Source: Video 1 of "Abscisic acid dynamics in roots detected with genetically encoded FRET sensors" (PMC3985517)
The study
The authors build FRET sensors (ABACUS) for the plant hormone abscisic acid (ABA) and use them in yeast and in living Arabidopsis seedlings to follow ABA inside cells.

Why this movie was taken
To test the sensor in a growing root given increasing doses of ABA. An Arabidopsis seedling root (rdr6-11 silencing mutant) carrying ABACUS1-2µ (Kd about 2 µM, UBQ10 promoter, no targeting sequence) grows in a RootChip16 perfusion chamber. Left: false-colour ratio DxAm/DxDm (acceptor over donor emission, donor excited; bar 1.2 to 2.1), which rises when the sensor binds ABA. Right: YFP, acceptor emission on direct acceptor excitation (AxAm), an indicator of sensor amount. Centre: charts for three outlined regions, ratio magenta, normalised YFP yellow; full traces are always drawn and a red line marks current time. Grey bands are six 15-min pulses, 0.1 to 312.5 µM (+)-ABA in 5x steps, given as racemic mix. Epifluorescence; typical interval 1 min; clock in minutes; scale bar 100 µm.

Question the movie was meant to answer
Do the ratio and YFP signals change during the ABA pulse series, and if so when, where and how much?

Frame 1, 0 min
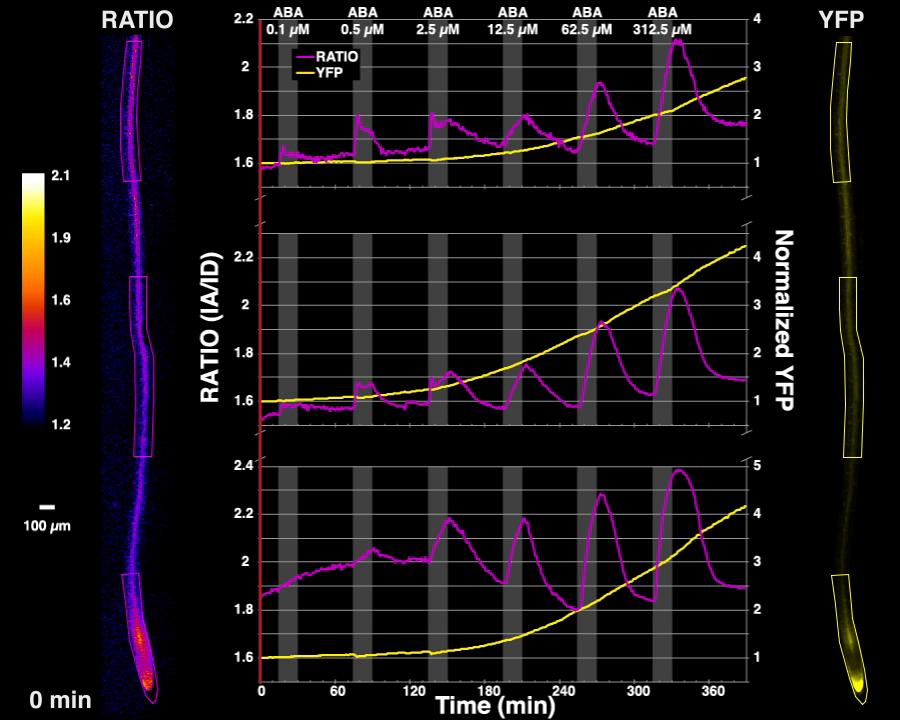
The subject is a growing Arabidopsis root, with its tip at the lower end and older, differentiated tissue above. Its cells make ABACUS1-2µ, a FRET sensor in which ABA binding brings a receptor module (PYL1) and a fragment of its phosphatase partner ABI1 together, raising the acceptor/donor ratio. With no targeting sequence, the sensor should mainly report ABA in the cytosol and probably the nucleus. From other work, ABA enters root cells through transporters and by diffusion of its uncharged acid, then is removed by CYP707A hydroxylation, glucose conjugation or export. The rdr6-11 mutation limits transgene silencing. Each pulse therefore tests uptake, and each washout tests clearance, across doses from well below to far above the sensor's 2 µM Kd.

The root is now unchallenged, about 15 min before the first pulse. The tip already has the highest ratio, about 1.86, against roughly 1.5 to 1.6 in the two older regions. YFP is strongest in the last 100 µm, probably the root cap, and a fainter core lies about 240 to 390 µm back, probably the transition to elongation. The meristem between them is dim although its cells are small and cytoplasm-rich, so cytoplasm content cannot explain the pattern; zone-specific expression, sensor stability or optics could. The ratio is also higher in the two sensor-rich zones and lower between them. More basal ABA is possible, and a more sensitive ABACUS shows high ratios in untreated meristem and elongation zones, but earlier sensors did not show these differences (PMC10356609). Background light in sensor-poor tissue could therefore shape this map. Normalised YFP is 1 in every region by definition, and the pre-drawn traces describe later times.

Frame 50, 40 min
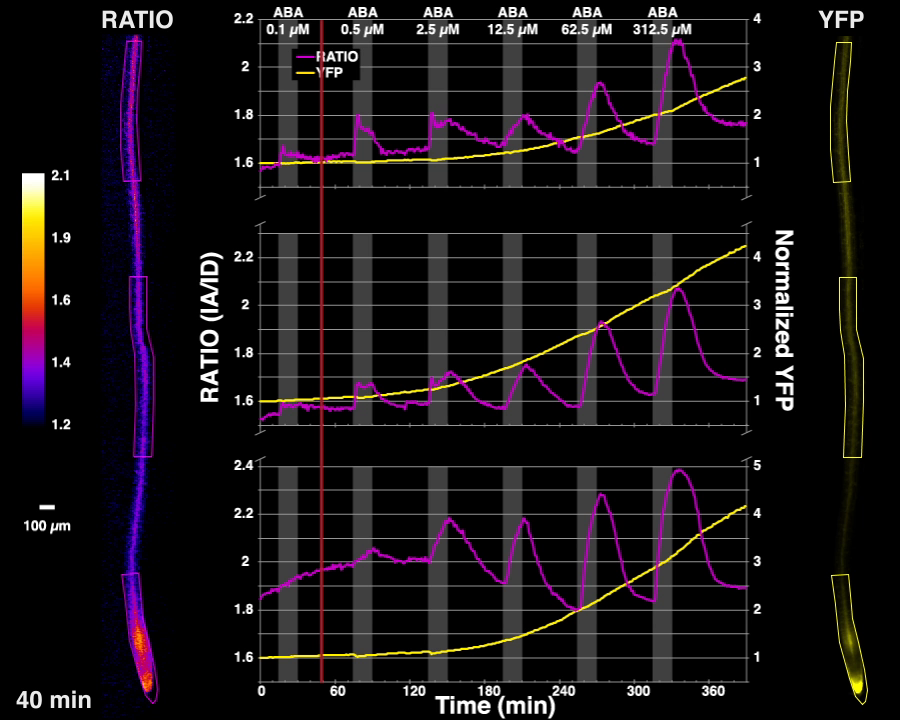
The root meets its first ABA dose, and its sensor barely responds. At 0.1 µM, twenty-fold below Kd, equal ABA inside and out would occupy only about 5% of sensor, although ion trapping of the acid in the more alkaline cytosol could raise this.

Near pulse onset, the oldest region steps up from about 1.60 to 1.67, then relaxes during the pulse; the middle region steps from about 1.55 to 1.59 and stays there after washout. Some ABA binding is possible, but such abrupt steps, without matching washout declines, could also reflect the solution switch.

The tip climbs steadily from about 1.86 to 1.97, and its ratio image brightens just behind the apex. Because this rise began before ABA arrived and continues after removal, the pulse cannot be its sole cause; rising endogenous ABA or sensor or optical drift are possible. Normalised YFP stays near 1, so sensor amount has hardly changed.

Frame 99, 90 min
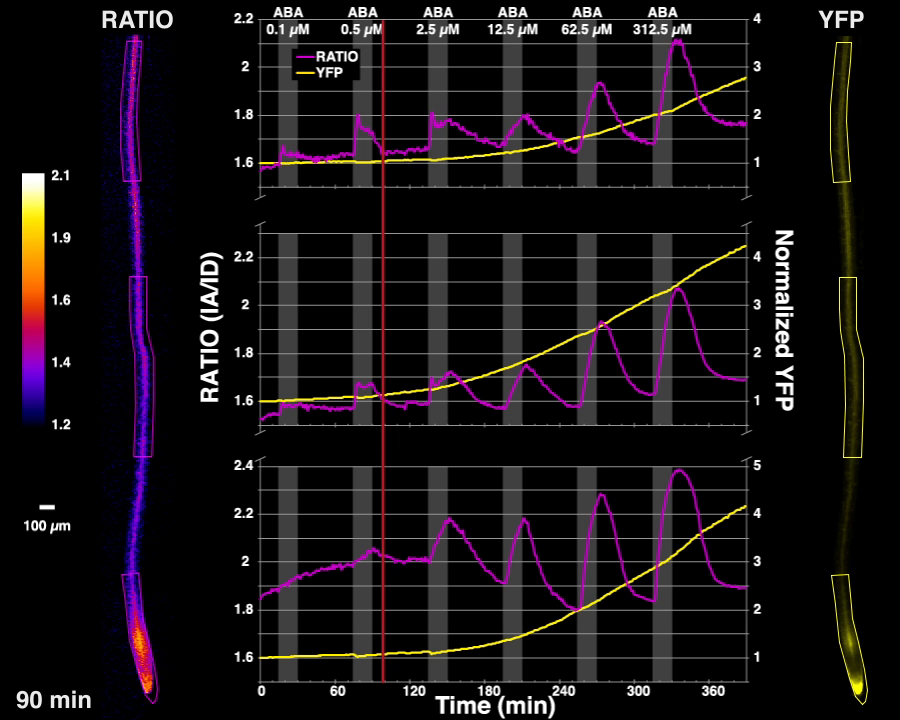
The root now reports its second ABA dose, 0.5 µM, which could occupy about 20% of sensor at equal concentrations inside and out. The chart cursor is at about 98 min, some 8 min into washout.

The tip cells respond slowly: their ratio rises from about 1.99 to a small peak of 2.05 near the pulse's end, then eases to about 2.02, consistent with gradual uptake and the start of clearance on top of the earlier upward drift. The middle region jumps from about 1.57 to 1.67, holds, then falls to near 1.61. The oldest region jumps further, from 1.62 to 1.80, and has returned to about 1.64.

These falls make reversible ABA binding more plausible than after the first pulse. However, the oldest region starts falling while ABA is still flowing, and YFP dips slightly at onset, so the solution switch probably contributes to the abrupt steps. Transcriptional induction of CYP707A seems too slow for that early decline. Normalised YFP has risen only to about 1.1 in the middle region, less elsewhere.

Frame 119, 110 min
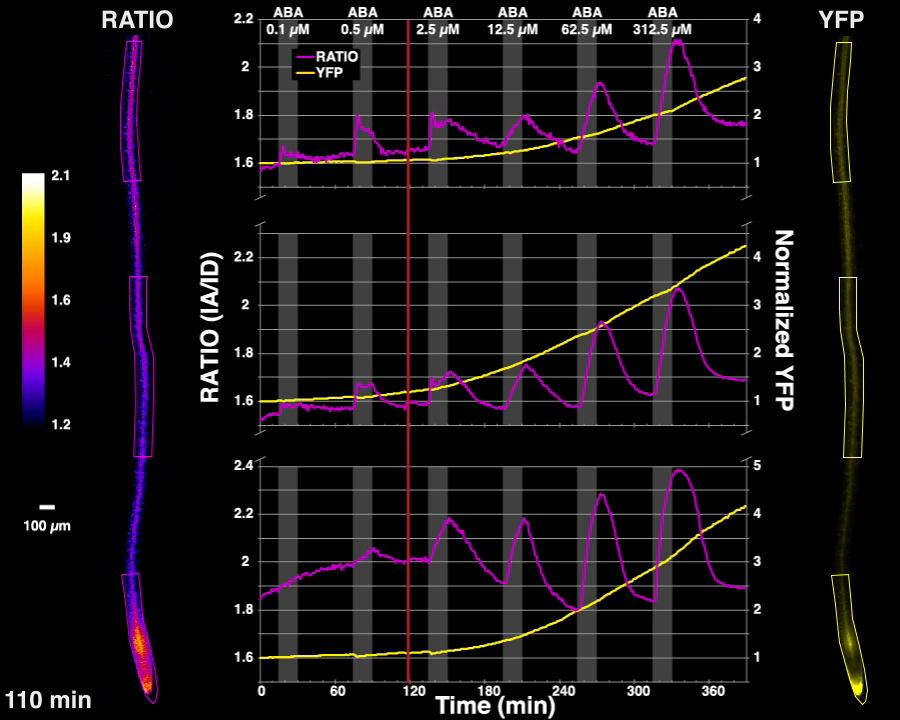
The root has largely cleared the second ABA dose and now sits at a near-steady baseline, about 28 min into washout. In the middle region the ratio completes its smooth fall, from about 1.61 to 1.58 within 20 min of washout, then holds near 1.59, close to its 1.57 before the pulse. This gradual tail looks more like ABA leaving the cells and the sensor releasing it than like a solution-switch step. Export, diffusion and existing catabolic or conjugating enzymes could all contribute, and the ratio cannot separate them. The oldest region stays near 1.65, slightly above its earlier level.

The tip settles at about 2.0, its earlier climb stalled. Basal ABA may have reached a balance between supply and removal, or a slow sensor or optical drift may have levelled off.

Normalised YFP creeps to about 1.2 in the middle region and 1.1 or less elsewhere. Sensor is therefore not being lost as the ratio falls, which supports unbinding.

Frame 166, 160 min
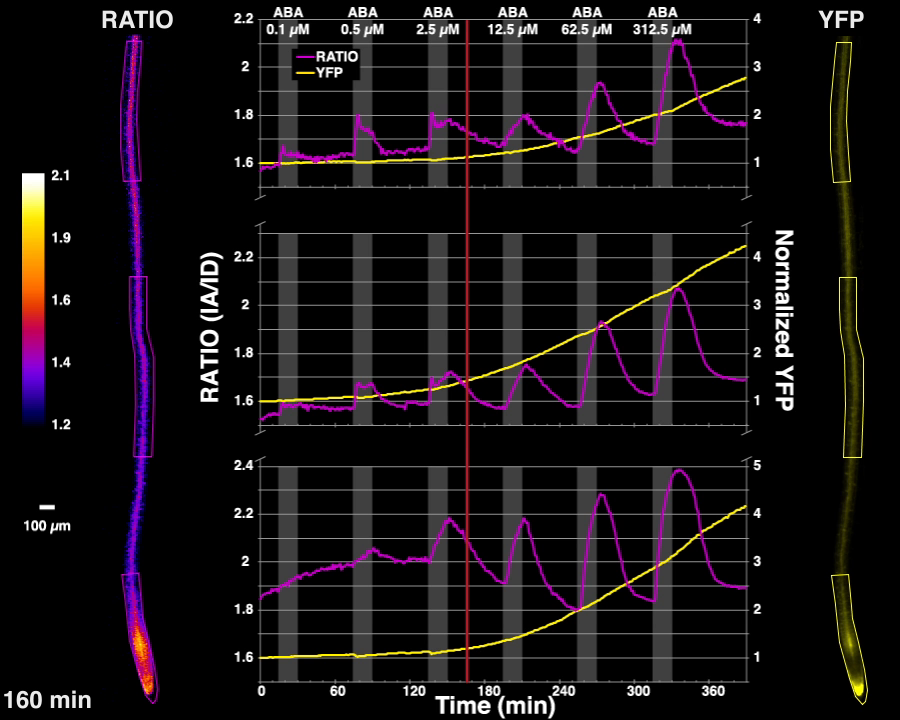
The root now gives its clearest reversible ABA response so far. 2.5 µM would fill roughly 55% of the sensor if levels inside and out were equal. The tip ratio climbs smoothly from 2.0 to 2.18 during the pulse and peaks within minutes of its end. By chart time 165 min, about 15 min into washout, it has fallen to about 2.1, well beyond the earlier drift.

The middle region shows two phases: an abrupt step from 1.59 to near 1.68, then a slower rise to 1.72 that peaks just after washout begins. The oldest region jumps from 1.66 to 1.80, partly sags, then holds near 1.78 before declining. The jumps probably include the solution switch, while the slow phases fit ABA uptake and sensor binding. The delayed peaks suggest residual ABA in chamber or walls, or slow sensor kinetics.

Normalised YFP keeps rising, to about 1.4 in the middle, 1.2 at the tip and 1.1 in the oldest region. Sensor is therefore accumulating as the ratios fall; ABA may promote this, but the middle region's rise began earlier.

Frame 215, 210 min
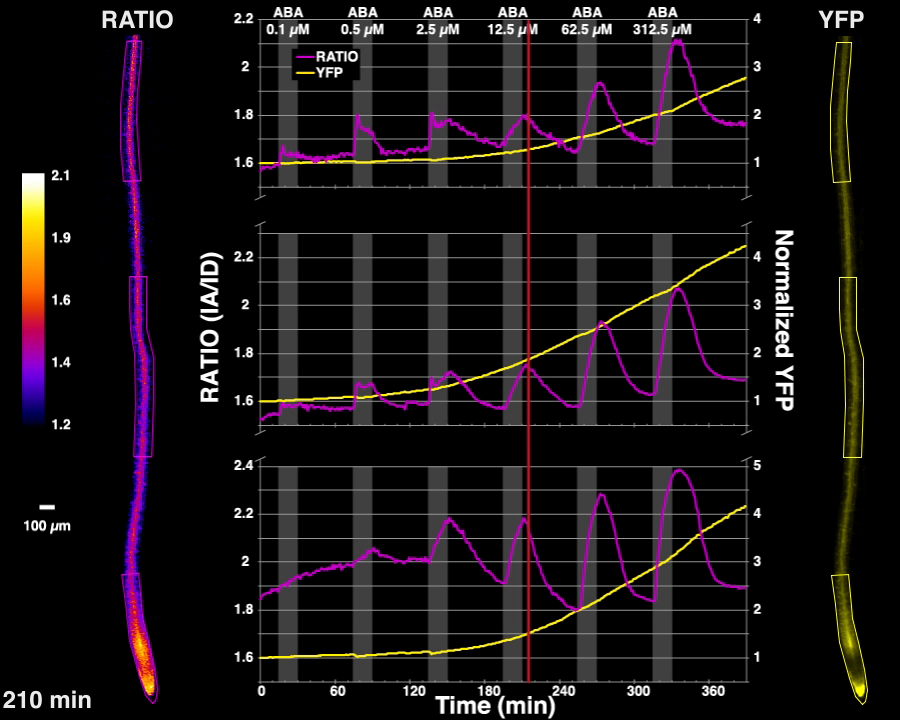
The root now takes up its fourth ABA dose, 12.5 µM, which would fill about 85% of the sensor at equal levels inside and out. First it cleared the third: the middle region returned to about 1.57 and the tip sank to 1.91, below its earlier 2.0 plateau. The tip then climbed to about 2.18, peaking within minutes of washout, and is falling again.

The tip's rise is larger than before (about 0.27 versus 0.18), but its charted peak is no higher despite five times more ABA. In the ratio image, however, the root cap, meristem and the tissue behind them all peak higher than at 2.5 µM, most clearly the cap. The equal peaks therefore need not mean a cellular ceiling. New sensor is accumulating mainly in the proximal, low-ratio part of the tip region, which would drag down a signal-weighted average. ABA-induced clearance, including CYP707A induction, now has had time to act, but the trace alone cannot show it.

The middle region rises smoothly to 1.75 and the oldest to 1.80, without the earlier abrupt jumps, so uptake and binding now dominate. Sensor keeps accumulating: normalised YFP is about 1.9 in the middle, 1.5 at the tip and 1.3 in the oldest region.

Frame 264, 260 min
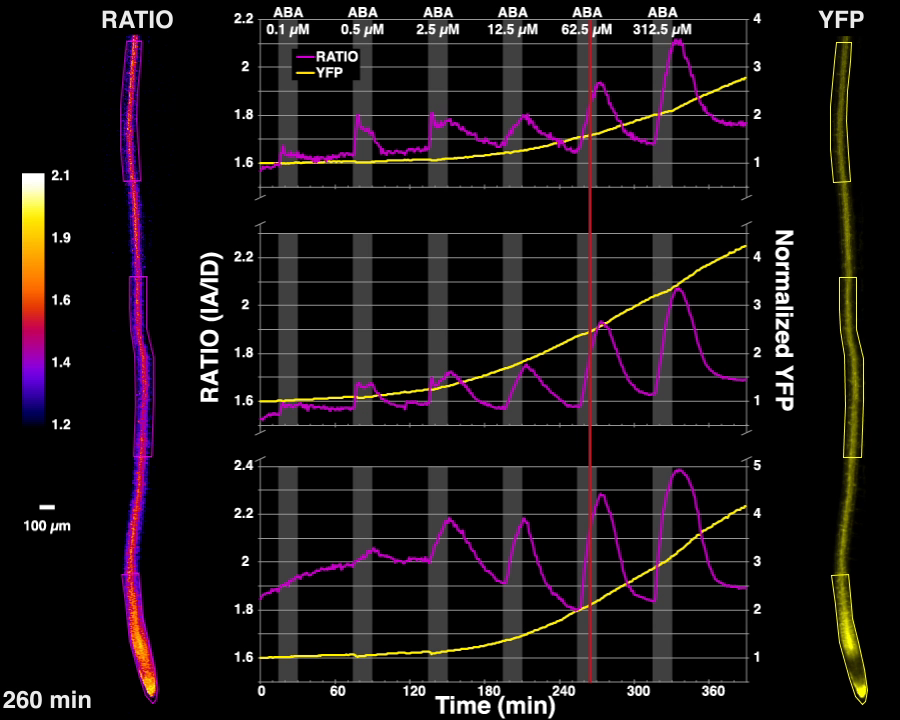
The root cleared the fourth ABA dose, reset its sensor, and is now loading the fifth, 62.5 µM, with the chart cursor about 10 min into the pulse. In the tip the ratio fell from 2.18 to about 1.80, half of it within about 13 min, against 19 min after the third pulse. The middle and oldest regions did not speed up, taking about 14 min before and 16 to 17 min now. Clearance may thus be strengthening in the tip through CYP707A, conjugation or export, but there is no general acceleration.

The tip average is now below its starting 1.86, yet no zone of the tip falls clearly below its own starting ratio in the ratio image. Depletion of endogenous ABA is therefore not established: sensor accumulating in low-ratio proximal tissue could lower the average by itself.

After a lag of a few minutes, the tip has climbed to about 2.1, the middle and oldest regions to about 1.8, all smoothly. The root cap leads and is now the brightest zone in the ratio image, reaching half its rise 2 to 3 min before the tissue behind it. Its outermost position may give it ABA first. The rise is steeper than at 12.5 µM, consistent with uptake limitation. Sensor keeps accumulating: normalised YFP is about 2.4 in the middle, 2.1 at the tip and 1.6 in the oldest region.

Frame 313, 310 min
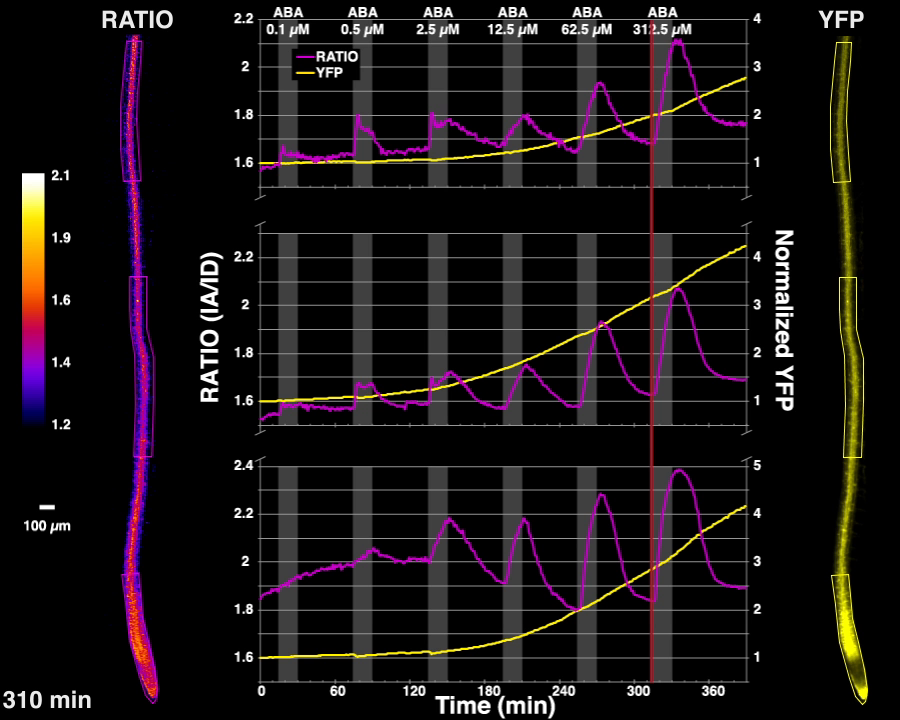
The root has completed its fifth ABA response and is almost cleared as the sixth pulse begins; that dose has not yet acted. All regions peak about 3 to 5 min after washout starts: the tip at 2.28, the middle and oldest regions near 1.92. The tip exceeds its earlier 2.18 ceiling, confirming that those peaks did not saturate the sensor.

Tip cells lose about half this gain within roughly 14 min and most within 25, then ease to 1.84. The other regions fall with a similar half-time, so clearance keeps pace with a larger load, by metabolism, conjugation or export. The middle and oldest regions end near 1.63 and 1.68, slightly above their previous baselines. Within the tip, the root cap returns to its starting ratio, whereas the proximal tissue that has gained much sensor stays higher. That favours a baseline shift from added sensor over residual ABA, without excluding it.

Normalised YFP reaches about 3.2 in the middle, 2.9 at the tip and 2.0 in the oldest region. Within the tip, sensor brightens mainly behind the apex, beyond a dimmer band that is probably meristem. The apex has advanced only about 50 µm in 5 h relative to fixed older tissue, near 10 µm per hour, against about 100 µm per hour for wild-type roots on a microscope (PMC10671601). It was already this slow before the strong doses, so ABA is not the only restraint.

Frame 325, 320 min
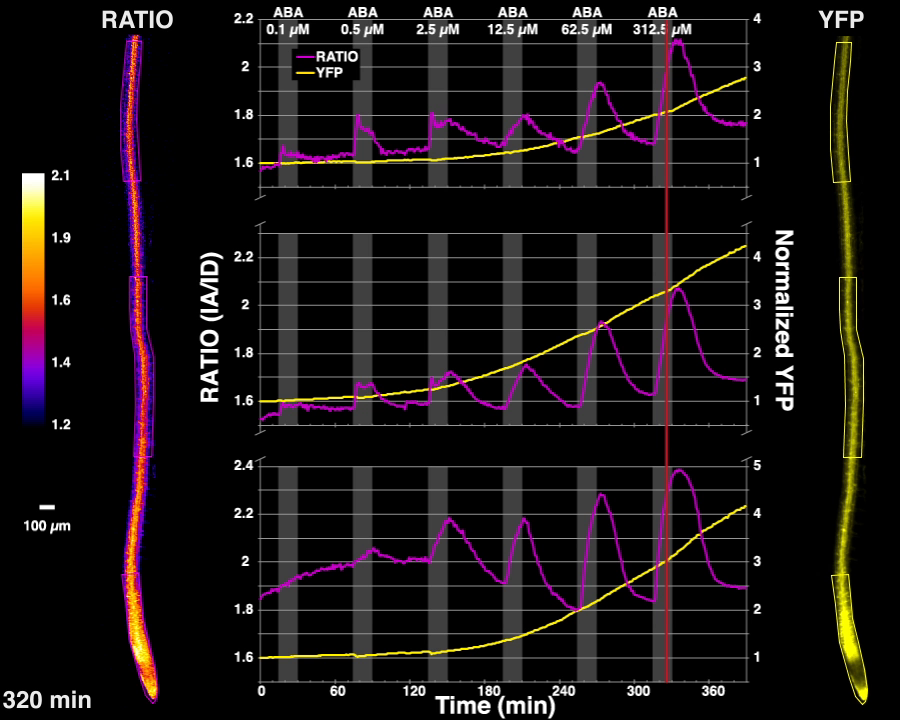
The root is now loading the sixth and largest ABA dose, 312.5 µM, about 10 min into the pulse. Its ratio stays flat for the first 2 min or so, perhaps solution delivery plus wall crossing, then rises smoothly in all three regions: the tip from 1.84 to about 2.25, the middle from 1.63 to 1.9 and the oldest from 1.68 to about 1.95.

The tip's gain exceeds the roughly 0.3 reached at a similar point in the fifth pulse. If ABA had equalised across the membrane, either dose would nearly fill the sensor, so this steeper rise suggests that internal ABA lags the medium, limited by entry and opposed by clearance. Sensor kinetics may also slow it.

The highest ratio now lies behind the meristem, probably in the transition and elongation zones, with the root cap next and the meristem between them lowest. During the fifth dose the cap led; here all zones rise within a minute or two of each other. The low meristem ratio could mean less ABA there, or its scarce sensor may be diluted by background light. Normalised YFP gains only about 0.1 to 0.2, with a slight slowing in the two older regions, so sensor accumulation cannot explain the rise. A pH change might alter YFP, but its direction is uncertain: ABA enters as a weak acid, yet it alkalinises guard-cell cytosol in other work (PMC3985518).

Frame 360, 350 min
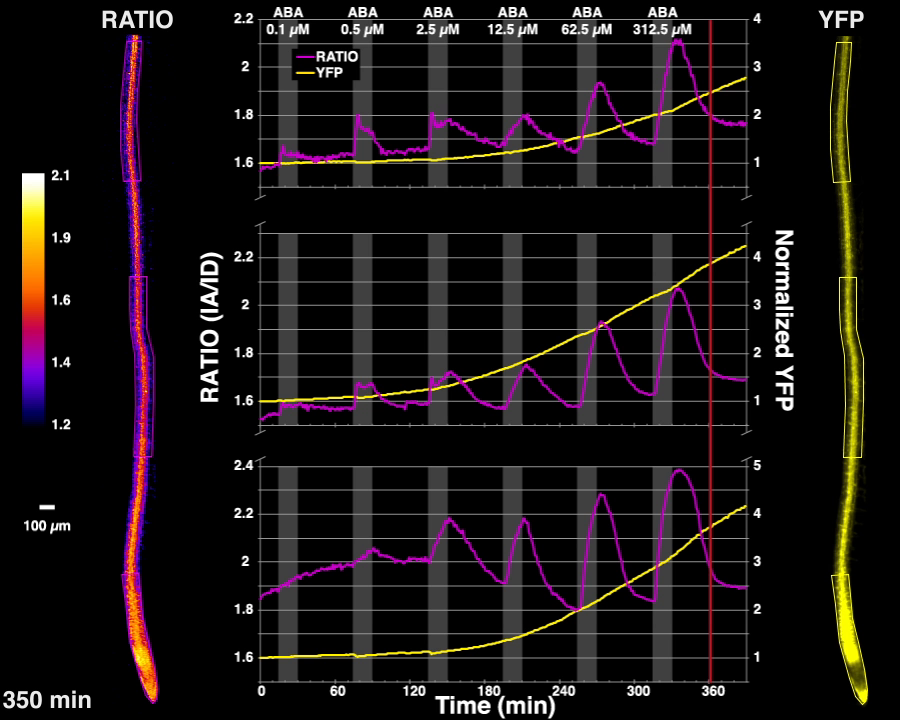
The root has peaked on the highest ABA dose and is now clearing it, about 30 min into washout. All three regions keep rising for roughly 5 to 8 min after supply stops, peaking near 2.38 at the tip, 2.07 in the middle and 2.11 in the oldest region. Fivefold more ABA adds only 0.1 to 0.2 over the fifth pulse, so sensor occupancy is probably nearing its limit. The root cap fits this best, since it peaks at nearly the same ratio as after the fifth dose, while the tissue behind the meristem goes clearly higher.

The tip's broad, rounded top fits it too: internal ABA may already be falling while the sensor stays nearly full. Residual ABA in chamber or walls could also prolong it. The ratio then falls steeply, about half the gain going within 14 to 18 min of the peak in the tip and middle, to about 1.97 and 1.73, with the oldest region at 1.80. Clearance therefore keeps pace even with this load, with the last high-ratio patch just behind the meristem.

Normalised YFP climbs to about 3.9 in the middle, 3.7 at the tip and 2.5 in the oldest region. After washout its slope steepens clearly, by about half at the tip and to nearly double in the middle. Lifting of ABA-associated quenching or a pH effect could add to accumulation; the older regions' slope had dipped during the pulse, the tip's had not.

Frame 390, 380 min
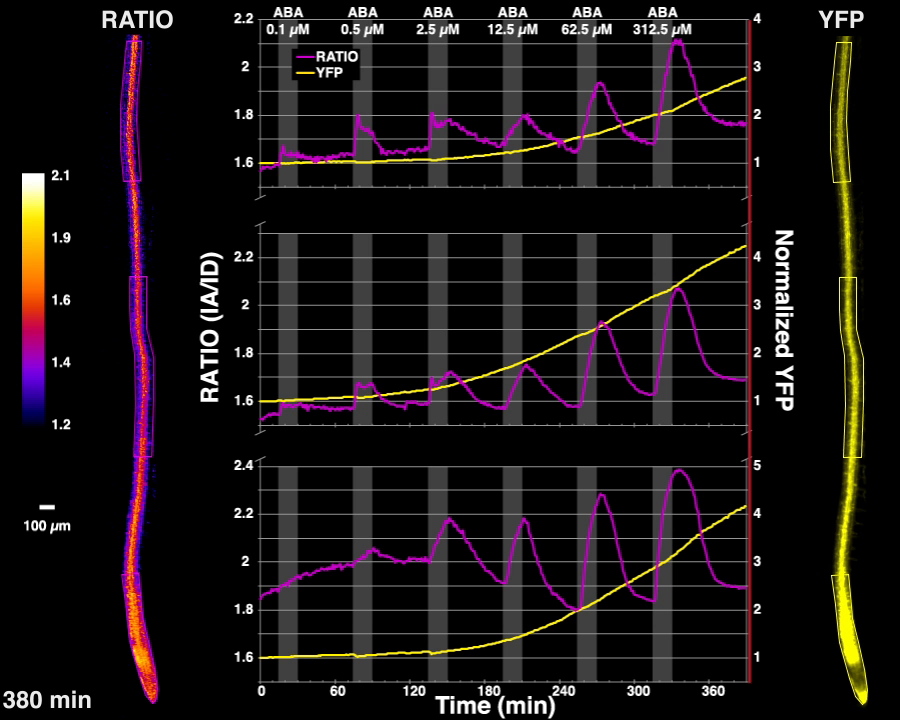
The root has finished clearing the largest ABA dose and settles at a new, slightly higher baseline. Between about 30 and 60 min of washout, the ratio eases from 1.97 to 1.90 at the tip, 1.73 to 1.69 in the middle and 1.80 to 1.76 in the oldest region, with nearly all the fall in the first 15 min. The patch behind the meristem dims with it but remains the highest-ratio part of the tip.

These plateaus lie about 0.06 to 0.08 above those before the pulse. Within the tip the root cap is back near its starting ratio, while proximal tissue, which has gained far more sensor, sits well above its own start. A baseline shift as sensor outshines background therefore explains much of the pattern. Residual ABA, perhaps resupplied from walls or stored conjugates, or incomplete sensor release could add to it.

Normalised YFP still climbs, to about 4.2 in the middle and at the tip and 2.8 in the oldest region, while the ratio flattens. Sensor accumulation and ABA binding are thus separable: binding reverses after each larger pulse, whereas sensor gain persists. Without a mock-treated root, ABA's role in that gain remains open.

